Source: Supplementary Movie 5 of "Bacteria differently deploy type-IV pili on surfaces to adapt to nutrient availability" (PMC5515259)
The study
The authors film and track thousands of P. aeruginosa cells on glass in flow cells under different nutrient conditions, and sort their pili-driven movements into types using pole velocities and the tilt of the cell body.

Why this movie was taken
It follows one cell that the authors class as attached by one pole. The strain is most likely the flagella-deficient ΔfliM mutant used for tracking; strain and medium are not stated for this movie. Top panel: bright-field image, no fluorescent marker; in the paper's similar images the yellow line is the trajectory of the leading pole. Bottom panel: tilt angle of the cell body in degrees (blue trace) against time in seconds; 0 means lying along the surface, 90 means upright. Tilt is estimated from the projected cell length. The time axis runs to a little under 1000 s over 195 frames, so about 5 s per frame. There is no scale bar in the frames.

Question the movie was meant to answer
How do the tilt of the cell body and the cell's path over the surface behave over time, and are the two related?

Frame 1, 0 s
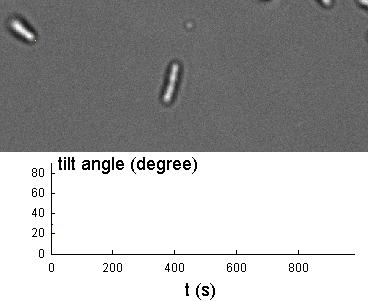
Each rod here is a single *P. aeruginosa* cell on glass, seen by the refraction of its body. The species builds type IV pili mainly at its poles. From other work, the PilB motor extends a pilus from pilin subunits, its tip sticks to the surface, and PilT-driven retraction hauls the cell along. If the strain is ΔfliM, swimming is excluded, leaving pili, adhesion, flow and Brownian motion to move the body. A cell bound along its side is held flat, whereas a cell held by one pole can pivot and lift the other, reducing surface contact and drag. The experiment asks whether such tilting goes with a change in the cell's path.

The cells are now well separated, so neighbours should hardly obstruct them. A tiny trajectory mark at the inner pole of the cell near the upper-left edge suggests that this is the tracked cell, with that pole leading. It projects shorter than the central rod, and a faint first point on the plot sits near 30°, so it probably starts partly tilted; a naturally shorter cell could look similar. The longer central rod appears to lie nearly flat. One frame cannot show pili or motion, so pilus activity remains an inference.

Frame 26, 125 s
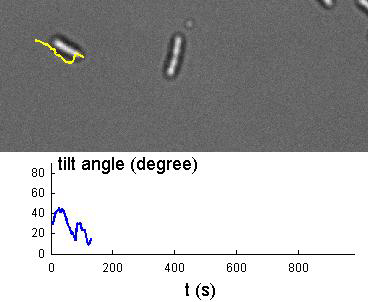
The tracked cell is crawling persistently, led by the pole marked by the trajectory, and it lowers its body unevenly as it goes. It advances by more than one body length, most plausibly through repeated pilus attachment and PilT-driven retraction at that pole. Flow or stage drift cannot easily explain this, because the central cell creeps along its own axis in another direction while a nearby speck stays put.

The tilt climbs from 30° to about 45°, falls to about 15° by 80 s, rebounds to 30°, then drops to about 10°. The projected body lengthens overall, supporting the earlier inference that it began tilted, probably with its rear pole raised. The rebound is less certain: at low angles, a small length error shifts the estimate considerably.

After 105 s the leading pole hooks sideways and the body swivels as it flattens, perhaps because one pilus released and another, pulling at an angle, took the load. Before that, the path stays fairly straight at both high and low tilt, so no simple relation is evident yet.

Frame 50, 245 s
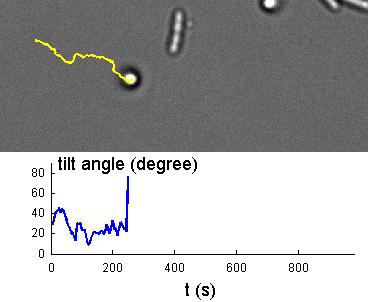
The tracked cell switches from crawling partly tilted to standing on its leading pole. Until about 240 s it keeps advancing, with tilt rising from 10° to around 20° and then wavering between 20° and 33°. Near 200 s the leading pole turns sharply and the body shifts sideways with little reorientation, probably as load passes between pili pulling in different directions. Because tilt barely changes, a sharp turn does not require standing up.

Then tilt jumps from about 22° to 77° in roughly one frame interval, and the rod collapses in projection to a round spot near the leading pole's last position. The rear has therefore lifted while the front stays held. The speed suggests that a last attachment along the body or rear gave way, letting retracting pili at the front, perhaps helped by Brownian motion, lever it upright. Division is unlikely, as no daughter cell is left behind. Whether standing changes the path can be judged only from what follows.

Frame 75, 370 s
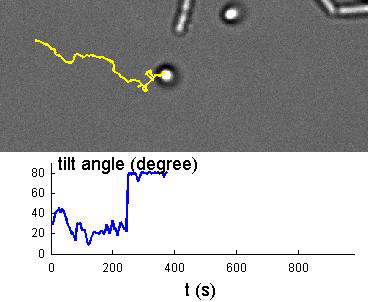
The tracked cell stays on end and keeps moving, but its steady crawl becomes an erratic walk. Tilt holds near 80° with two brief dips, to about 72° near 280 s and slightly near 365 s, when the free end visibly leans to one side of the held pole; 80° is close to the method's ceiling, since an upright rod still projects its own width. The cell first edges forward and pauses, then the whole upright body shifts sideways by almost half a body length at 305–325 s, partly comes back, and heads forward again. Net progress is about one body length in 125 s, roughly two-thirds of the early crawl's pace.

With one pole holding, the body axis no longer favours a direction, so successive pili pulling from different sides can probably redirect it freely. The sideways shift is too large to be wobble of an upright rod in place. The small loop plotted before it is no wider than the rod itself, so swaying about the pole could have drawn it.

A neighbour lies down and stands again while travelling, showing the posture is reversible, and the central cell still glides along its axis while flat. This supports a link between standing and tortuous paths, though sharp turns also occurred at low tilt.

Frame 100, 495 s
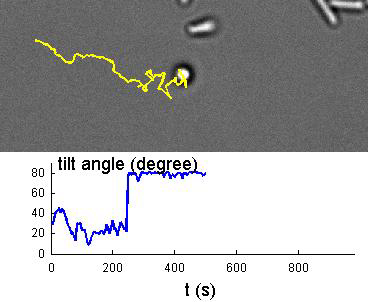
The tracked cell remains anchored by one pole and keeps walking erratically, so its pili are probably still taking turns pulling in different directions. It jitters back and forth, moves forward, then shifts sideways and partly back before 495 s, for a net advance of only about half a body length. Tilt stays between about 75° and 80°, so none of this requires the cell to lie down.

Not every zigzag is travel by the held pole. Between about 375 and 395 s the rod leans to one side, and the trajectory mark jumps to its far end; that end is broad and blurred, as a raised end looks, while the sharp, dark-edged end, which matched the leading pole during crawling, stays near its old place. The apparent dart and return around 390 s are therefore mostly the free end swinging out and back about a flexible polar anchor. Brownian motion or an off-centre pilus pull could tip it.

The neighbour provides a contrast: after wavering near upright, it lowers by 450–495 s and travels farther, with its narrower end leading. The central cell crawls almost out of view while flat. Both support the link between body alignment and directed travel, though they do not prove cause.

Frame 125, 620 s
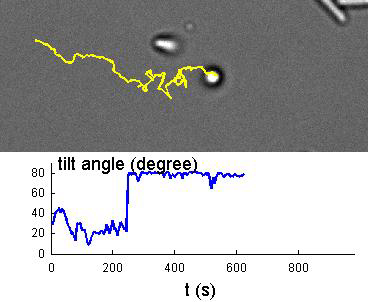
The tracked cell stays attached by one pole but changes how it walks, from back-and-forth movement to a steady advance. Around 510–520 s its body tips strongly backward, over ground already covered, with plotted tilt falling to about 65°, and it is upright again by about 535 s. The sharp, dark-edged end stays toward the front while the broad, blurred end reaches back, so the free rear probably toppled and rose about the held pole; much of the plotted backward step could reflect this swing rather than travel by the pole.

From 535 s the cell then travels forward along a curved path, making about one body length in 85 s, close to the net pace of its early crawl and about twice that of the preceding standing phase. Tilt stays near 76–79°, so standing permits tortuous paths but does not impose them. Probably pili on one side of the pole now dominate; the slight lean at 580–600 s, with the pole ahead, might help keep that bias.

The partly tilted neighbour travels the opposite way, which argues against flow carrying both cells. It passes so close near 570 s that the two outlines nearly touch, yet neither cell reverses. Tilt and path therefore look related only loosely.

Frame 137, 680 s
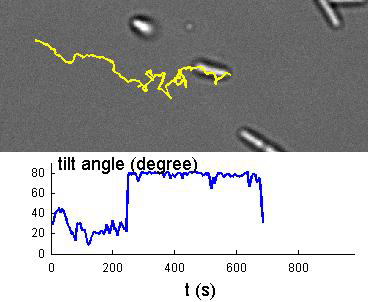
The tracked cell ends more than 400 s of standing and lowers its body back toward the glass. It first leans around 630–640 s with its body trailing to one side, stands again by 650 s, then leans to the other side by 660 s. The body has therefore swung around its attached pole, which fits a flexible polar anchor, probably pili. The plotted dip lags the first visible lean slightly.

Between about 670 and 680 s the pole darts forward and tilt falls from about 75° to 31°. The body stretches out behind the pole, so a strong pilus retraction probably pulled the base ahead while drag toppled the lagging rod. Chance tipping followed by adhesion of the rear is also possible. The neighbour is still travelling the opposite way, so flow is a poor explanation.

The cell is back near its early crawling tilt, so standing is reversible. Lowering coincides with a fast step along the body axis, but whether straighter crawling resumes is not yet shown.

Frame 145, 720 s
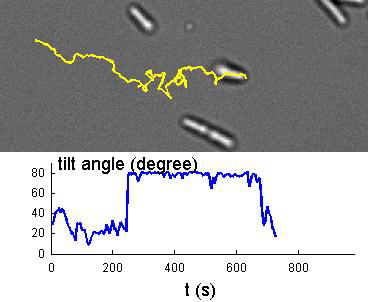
The tracked cell resumes directed crawling once its body is down. Over these 40 s the leading pole advances about half a body length along a nearly straight path, at roughly its early crawling speed and without the reversals of the standing walk. This strengthens the link between lowered posture and straighter travel, although one short run cannot separate cause from coincidence.

The rear is not yet firmly attached. Tilt rebounds from about 28° to 46° near 695 s and then sinks to about 17°, while the body swings to one side around 715 s and back by 720 s. The pole keeps its heading throughout, so probably pili at the front set the course and the loosely held rear follows. The final low tilt is uncertain, because the projected body looks no longer than at 680 s.

The neighbour also lies down. A long cell with a midbody break, probably preparing to divide, travels faster in the opposite direction, roughly along its axis.

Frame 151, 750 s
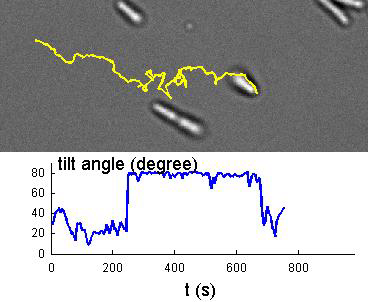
The tracked cell keeps crawling by its leading pole but turns onto a new heading while its rear lifts again. Between 720 and 725 s the pole steps sideways, and it then advances steadily along the new course, covering roughly half a body length in 30 s without reversing. The body swings to line up behind the pole, with a brief swing back near 740 s, so the front is probably being pulled by pili in a new direction and the loosely held rear follows.

Tilt rises from about 17° to 32° as the turn starts, then more gradually to 45°, and the projected body shortens. A half-lifted rear therefore still permits directed travel, as in the early crawl; the straighter path seems to depend less on lying flat than on not standing fully upright.

The long cell flexes at its midbody near 735 s, which supports an approaching division. Its trailing half then broadens and blurs, perhaps because it too is lifting.

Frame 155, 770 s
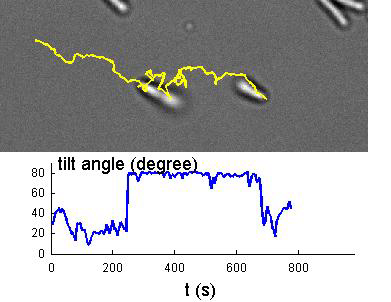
The tracked cell keeps crawling with its rear raised, led by the same pole and without reversing. It gains roughly a third of a projected body length in 20 s, so its pace has changed little, although the pole barely moves between 755 and 760 s. Tilt stays near 45°, touches about 51°, then eases to about 46°. The leading end remains narrow and sharp while the rear is broad, as expected if pili hold and pull the front. This again suggests that moderate lifting does not by itself make the path wander.

The long cell bends at its midbody by 755 s as its leading half turns toward a new heading, then straightens. The constriction probably acts as a flexible hinge between the future daughters. Its trailing half sharpens at 755–760 s, then blurs and projects shorter by 770 s as the cell swings and advances. That reversible change supports repeated lifting of the trailing half, rather than growth, but the daughters have not visibly separated.

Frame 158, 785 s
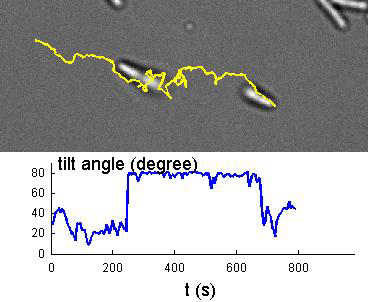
The tracked cell keeps crawling with its rear raised, still led by the narrow, sharp pole. That pole advances in three small forward steps, the first slightly shorter than the others, gaining a little under half a projected body length in 15 s without reversing, a somewhat faster pace than over the previous 20 s. The broad rear follows along nearly the same line. Such stepwise progress would fit repeated pilus pulls, though pili cannot be seen. Tilt stays near 45°, so the lifted posture is now sustained while the course stays straight, reinforcing the view that moderate lifting is compatible with directed travel.

The long, constricted cell moves faster the opposite way. Its leading pole first heads sideways, turning the body, then curves back as the body realigns. The trailing half looks sharper at 775 s and blurs again by 785 s, consistent with another brief lowering and lifting. It crosses ground the tracked cell covered earlier but does not follow that path, so there is no sign here of trail-following.

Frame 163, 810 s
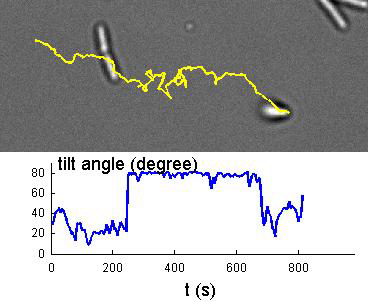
The tracked cell keeps crawling by the same pole, but it turns onto a new heading and lifts its rear more steeply. The pole advances nearly half a projected body length in 25 s without reversing, holding its course until about 800 s and then veering to one side. Tilt first sinks from about 45° to 32°, partly recovers, then jumps to about 57° by 810 s. In that last step the body swings into line with the pole and projects shorter, while the front stays narrow and sharp. Probably pili pulling at a new angle took the load at the front, and a weak rear contact let go during the swing. The turn begins before the steep lift, so standing up cannot be its cause here.

The long cell lowers its trailing half by 790 s and then stays sharp along its length, with the constriction plain between halves that have not separated. It nonetheless swings through roughly 50° before slowing after 800 s, so lying flat does not guarantee a straight course.

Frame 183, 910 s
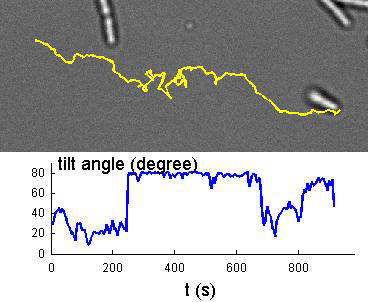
The tracked cell raises its rear almost upright yet keeps crawling in a directed way. Tilt climbs from about 57° to 70° by 825 s and to about 75° by 860–875 s, while the leading pole covers roughly one and a half body lengths in 100 s along a gently wavering course. Its pace is only slightly below that of the preceding crawl and does not fall further as the cell rises. This weakens my suggestion at 750 s that straight travel depends on not standing upright. Up to 895 s the body still leans behind its pole, so that slight lean may keep the same side of the pole, and its pili, facing forward.

Between 895 and 910 s the pole hooks sideways and steps ahead, tilt falls to about 47°, and the rear swings off to one side of the path. Probably a pilus pull or release at a new angle swung the loosely held body down; chance tipping is also possible.

The long cell, flat and flexing at its constriction, glides along its axis without visibly dividing.

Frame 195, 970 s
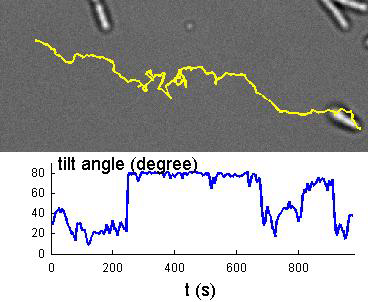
The tracked cell finishes coming down and resumes directed crawling, again with its rear only loosely held. Tilt sinks from about 47° to 18–20° by 920 s, and apart from a brief rise near 930 s stays low until 950 s, when it reaches about 15°. The pole meanwhile edges forward along its old course.

Between 930 and 940 s the rear swings aside by roughly 25°, and the pole then turns sharply while the body is nearly flat. The swing appears to lead the turn, so an off-axis pilus pull probably pivoted the body before dragging the front along; a passive swing is possible. Tilt climbs to 37–38° only after the turn, so lifting again cannot have caused it. The pole then runs along the new heading without reversing.

Overall, the most tortuous walking came with standing near 80°, but straight runs and sharp turns occurred at both low and high tilt. Posture probably shifts how freely polar pulls can redirect the cell, without dictating its path. The constricted cell glides farther away along its axis.

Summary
Each *P. aeruginosa* rod moves over glass, most plausibly by polar type IV pili that extend, stick and retract, although pili cannot be seen here; a cell lacking pili and flagellum, filmed in the same study, stayed in place for 1500 s. The tracked cell crawled by one pole from 0 to 240 s, tilted about 10–45°, with its rear probably only loosely held. At about 245 s its rear lifted to near 80° within roughly one frame, and the cell then stood for more than 400 s. Until about 535 s it shifted sideways and back with slow net progress, its free end sometimes swinging about the held pole, then advanced along a curved path while still upright. Between 670 and 680 s the pole stepped forward and the body came down, and directed crawling resumed. The rear rose steeply again from about 800 s, reaching 70–75° by 825–895 s with little slowing, then dropped to about 20° by 920 s. A sharp turn followed at low tilt. Neighbours travelled in other directions and a speck stayed put, so flow or drift is a poor explanation.

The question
The movie answers partly. Tilt switches reversibly between low and near-upright states, with abrupt changes near 245, 670–680 and 895–920 s and a steep rise from about 800 s. Tilt and path are related loosely. The most tortuous walking came during standing (250–535 s): the body's path was more than four times its net displacement, and net progress was less than half as fast as in the early crawl. Straighter crawling returned after lowering (720–785 s). However, the cell also advanced steadily when upright (535–620 s) or nearly so (825–895 s), and turned sharply at low tilt (near 200 and 940 s). Standing therefore permits wandering without imposing it. Some of the plotted zigzag is not travel: around 375–395 s the mark sits on the raised end of the leaning cell, and other small hops are no larger than the upright rod's own width. One cell cannot establish cause, and tilt estimates are coarse near 0° and near their ceiling of about 80°.

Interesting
First, the same sharp, attached end apparently led for the whole 970 s, and the overall heading survived the long standing phase. This could mean that pilus activity stays biased to one pole, perhaps through Chp mechanosensing, in which PilG recruits FimX and PilB to the sensing pole [PMC10519157]. I am moderately sure of the observation, less of the cause. Labelling pili in cysteine-substituted PilA cells, with tagged PilG or FimX, would test it.

Second, a constricted cell kept gliding and bent at midbody (near 735 and 755 s), while its trailing half seemed to lift repeatedly. The septum may act as a hinge, letting one future daughter pull while the other detaches. The bending is clear and the lifting probable; three-dimensional imaging with membrane and pilus labels could test this.

Third, the cell repeatedly stood up and came down. In a published model, pili pulling at one pole twist the body upright unless the body sticks to the surface [PMC11125545]. Changing adhesion at the rear could therefore set posture here, while the spread of active pili sets how much the path wanders. This is speculative. Holographic tilt measurements with pilus labelling, on glass of differing stickiness, would test it.

